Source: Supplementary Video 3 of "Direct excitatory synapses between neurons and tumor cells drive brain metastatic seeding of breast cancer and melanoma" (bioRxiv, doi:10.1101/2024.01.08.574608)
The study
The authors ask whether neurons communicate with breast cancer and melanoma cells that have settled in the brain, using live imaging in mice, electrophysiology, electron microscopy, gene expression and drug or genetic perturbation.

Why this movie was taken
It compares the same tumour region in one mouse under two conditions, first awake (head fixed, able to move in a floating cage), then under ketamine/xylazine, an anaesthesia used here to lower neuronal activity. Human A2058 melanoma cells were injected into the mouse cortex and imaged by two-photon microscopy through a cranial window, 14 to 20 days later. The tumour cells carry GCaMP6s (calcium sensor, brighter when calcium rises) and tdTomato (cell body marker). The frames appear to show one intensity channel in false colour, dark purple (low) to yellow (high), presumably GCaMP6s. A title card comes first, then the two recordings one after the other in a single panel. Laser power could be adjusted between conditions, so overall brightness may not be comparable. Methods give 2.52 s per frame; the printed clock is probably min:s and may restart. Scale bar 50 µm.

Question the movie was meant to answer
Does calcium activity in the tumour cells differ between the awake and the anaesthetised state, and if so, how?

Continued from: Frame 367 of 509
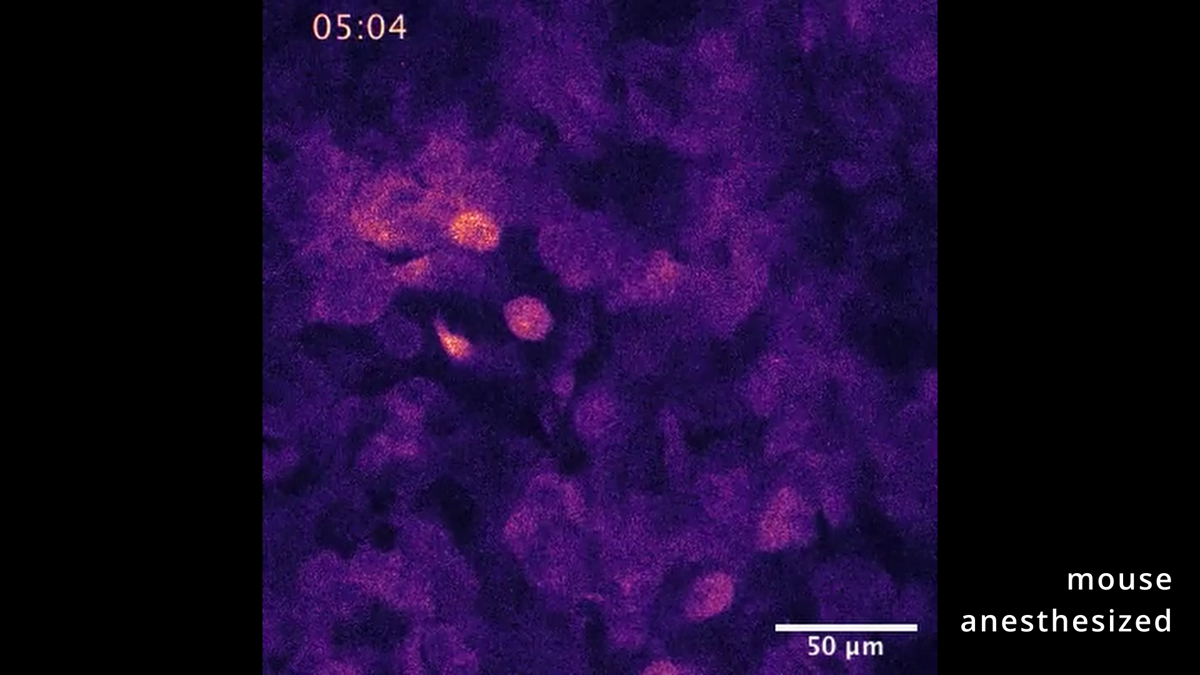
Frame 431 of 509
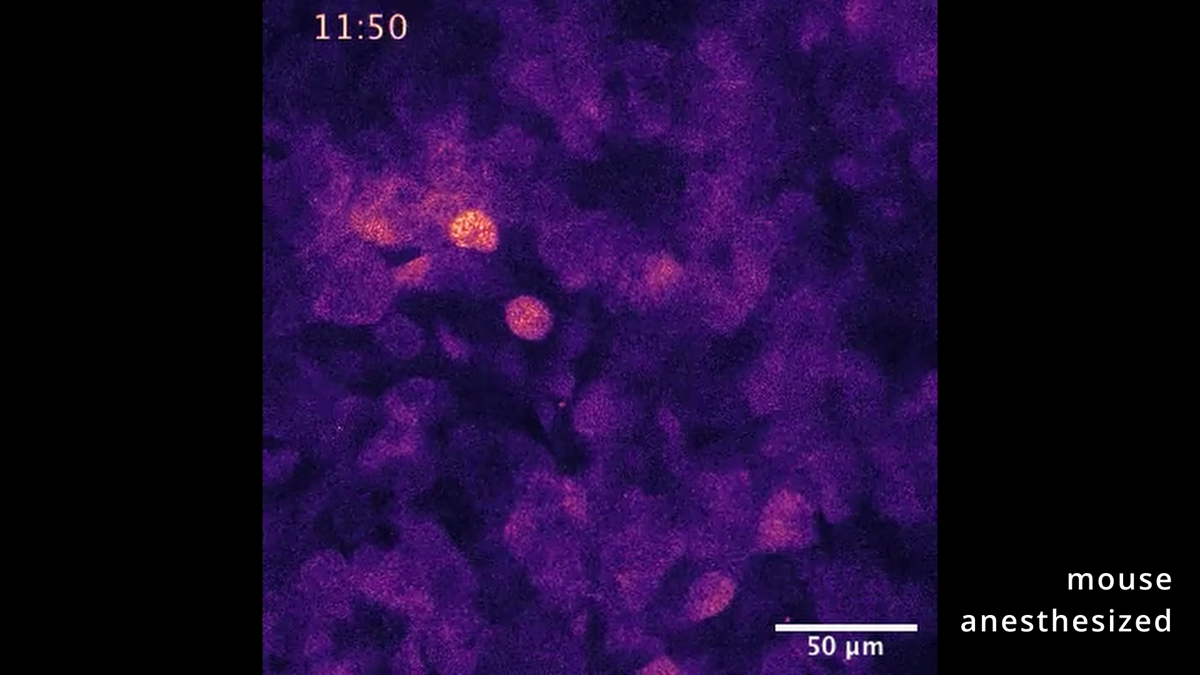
Under ketamine/xylazine, the melanoma colony remains sparse in its signalling: one transient ends and two new ones appear over nearly seven minutes. At 5:12 a cell about 15 µm long, next to the bright cell at the edge of the upper cluster, lit as a ring around a dark centre, then faded and was gone by 5:40. Calcium rose through its cytoplasm while its nucleus stayed dim, as expected for a cell that keeps the sensor out of its nucleus. The tapered cell beside the rounded one had cleared most of its calcium by 6:18 and was near baseline by 11:50, so its pumps and exchangers still work.

A slender profile about 14 µm long lit at 8:49, peaked near 9:16, had lost half its rise by 9:52 and was close to baseline by 10:40. It kept its position while neighbours stayed unchanged. That fits a self-contained transient in a small cell or process, triggered by its own stores or by residual local input.

The cell at the edge of the upper cluster instead brightened by about a tenth, so slow calcium loading and focal drift both remain possible. Unlike the ring-shaped cell, neither it nor the steady rounded cell shows a clear dim nucleus. Injured neurons with high calcium often accumulate GCaMP in the nucleus (PMC11232372), which would fit the earlier suggestion of high expression or stress.

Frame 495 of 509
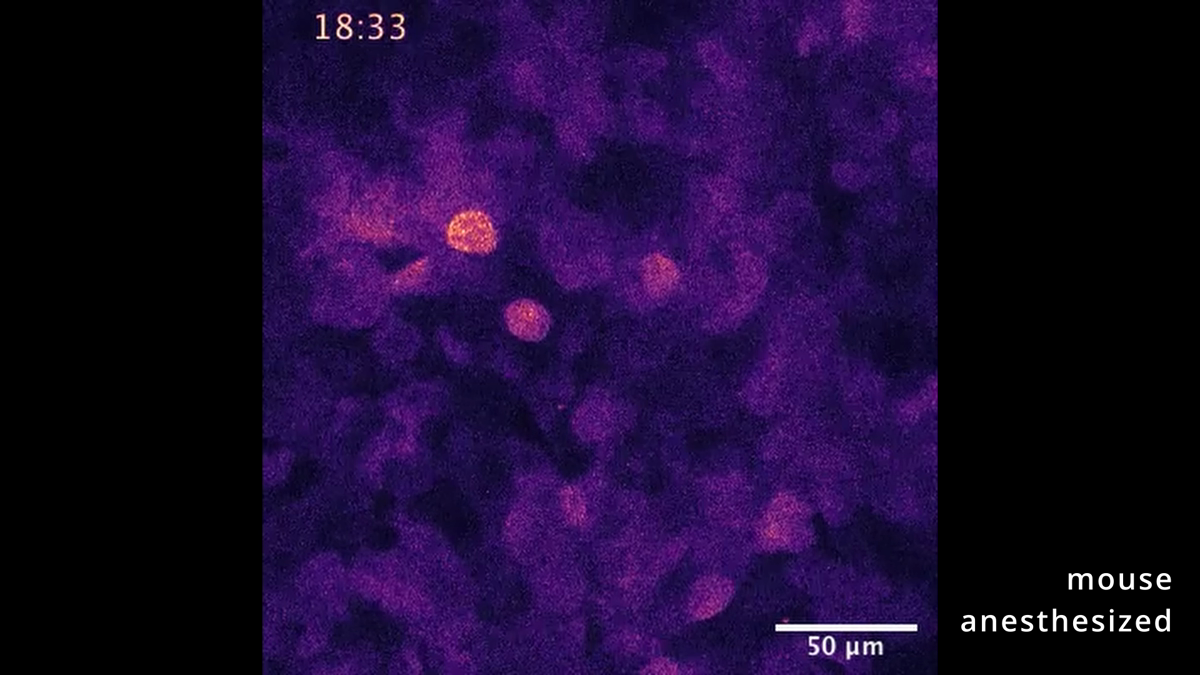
Under ketamine/xylazine, the melanoma colony has fallen almost silent: between 11:50 and 18:33 the only brightening that stands out is weak and partial. At 15:32 one corner of a wedge-shaped cell low in the colony rose by about a quarter and was fading within 10 s, which fits calcium entry or release confined to part of a cell. The tapered cell and slender profile that fired earlier stay near baseline. The cell at the edge of the upper cluster holds its raised level to about 14 minutes and then declines slightly, so it is in a sustained state rather than a transient, through chronic calcium, high sensor expression or a better-centred focus. A cell to its right becomes more distinct, which fits slow drift, while the cluster's left cell fades, perhaps by bleaching.

Four clear transients in over 18 minutes, against six or more in the first five minutes awake, fit reduced neuronal drive to the tumour. Drive would be changed rather than abolished, because in other mice ketamine/xylazine leaves cortical neurons firing in slow waves (PMC5648115). The support is limited: anaesthesia always came second, the awake colony was quiet in its last three minutes, and the drugs may act on tumour cells directly. A recovery recording after waking would help separate these.

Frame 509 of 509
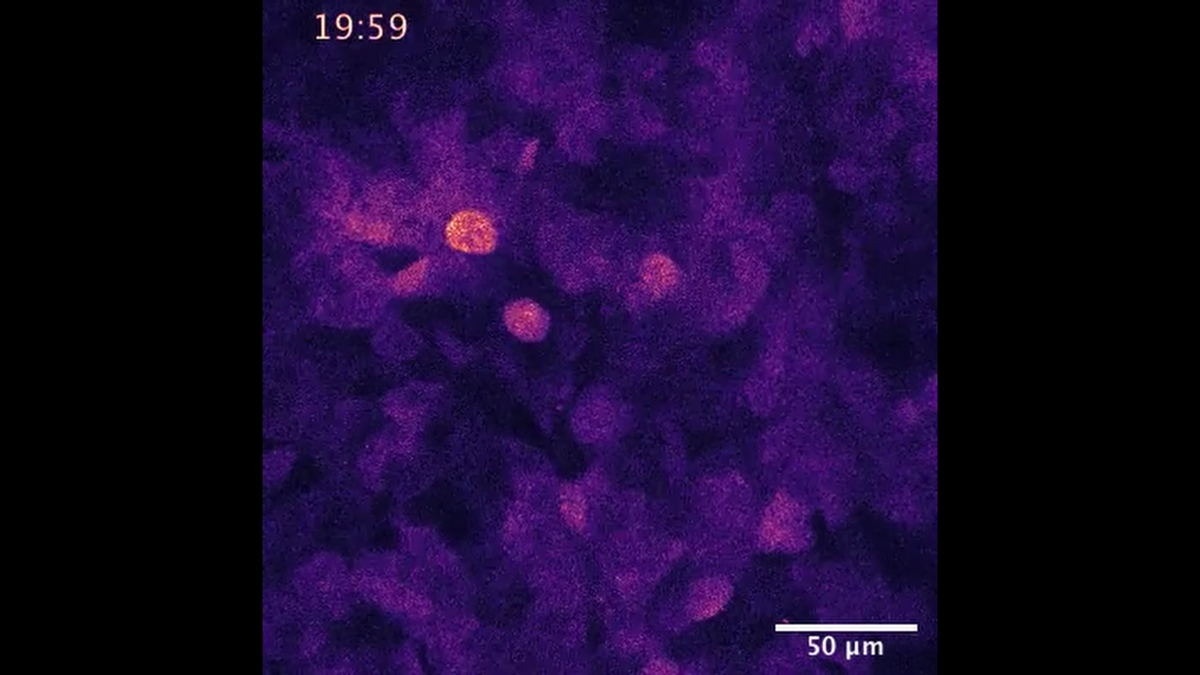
Under ketamine/xylazine, the melanoma colony breaks its silence with one more calcium transient. A slender profile about 13 µm long, just above the bright cell at the edge of the upper cluster, was indistinct at 18:33, lit at 18:36 and peaked around 18:41. It then faded in place, losing about half its rise by 19:59, while its neighbours held their levels, so focal drift is unlikely. GCaMP6s itself usually releases calcium within seconds, so the slow fall probably reflects prolonged entry or store release, or slow pumping in a small cell or process. It lies more than 100 µm from the slender profile that fired at 8:49, so this is a different cell or process. Activity under anaesthesia is thus scattered over several cells rather than owned by one pacemaker, and residual local input or intrinsic firing could explain each.

This raises the anaesthetised tally to five clear transients in 20 minutes, all confined to single cells or processes. Activity therefore looks sparser than in the awake recording but not abolished, consistent with reduced neuronal drive, with the earlier limits of order, movement and direct drug action unresolved.

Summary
The A2058 melanoma cells form a packed colony in mouse cortex. GCaMP6s reports cytosolic calcium, which can enter through membrane channels or leave internal stores before pumps clear it. Awake, single cells or small groups fired separately through most of the recording. A quiet-region cell fired three times (0:57, 4:42, 7:21 to 8:13). The largest event began at 4:54, saturated the sensor in a cell and its processes, and was nearly gone by 5:30. Further strong events came at 11:35, 14:16 and 16:35, and the last three minutes were quiet. Under ketamine/xylazine (clock restarted), a tapered cell fired at 3:21, a cell in a dark gap at 3:31, a ring-shaped cell at 5:12, and slender profiles at 8:49 and 18:36. I saw no colony-wide wave in either state. A rounded cell stayed bright awake, and one at a similar position did so under anaesthesia, probably through high sensor expression or chronic calcium.

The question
Yes, in this mouse: transients were rarer under anaesthesia. I count about fifteen in 20 minutes awake (frames 111 to 301) against five clear and two weak ones in 20 minutes anaesthetised (303 to 509). The largest events were awake (159, 222, 269), but strong firing persisted under anaesthesia (354, 407). Movement shifted the awake tissue several times (for example 135, 180, 268), yet most awake transients fell outside those moments. The drop fits reduced neuronal drive without proving it. Ketamine/xylazine leaves slow cortical waves (PMC5648115), anaesthesia came second, different cell outlines suggest a shifted focal plane, lower overall brightness could hide weak events, and the drugs may act directly on tumour cells or through astrocytes, where noradrenaline triggers calcium rises (PMC6981284).

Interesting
1. Rounded cells stay bright without a clear dim nucleus, unlike the ring-shaped cell that fired at 5:12 under anaesthesia. This could mean sensor overexpression, stress or chronically high calcium; I am fairly sure of the persistence, unsure of the cause. Calcium-lifetime imaging or a GCaMP-to-tdTomato ratio, with a viability dye, would help separate these.

2. Distant sites sometimes lit almost together without cells between them firing: 115 µm apart at about 5:00 and three sites within 20 s from 11:35, awake, and two cells 10 s apart under anaesthesia. A shared axonal or neuromodulatory input could do this, but chance is possible and confidence is low. Imaging neurons and tumour cells together in a fast volume, and testing coincidences against shuffled times, would decide it.

3. One awake cell fired repeatedly every few minutes, and three of the five anaesthetised transients took about 40 to 80 s to halve. An intrinsically active subset might cycle its stores without cortical drive. Confidence is moderate for the repetition, low for the cause. Tracking cells through repeated awake and anaesthetised sessions, while blocking store release or glutamate receptors, would test it.

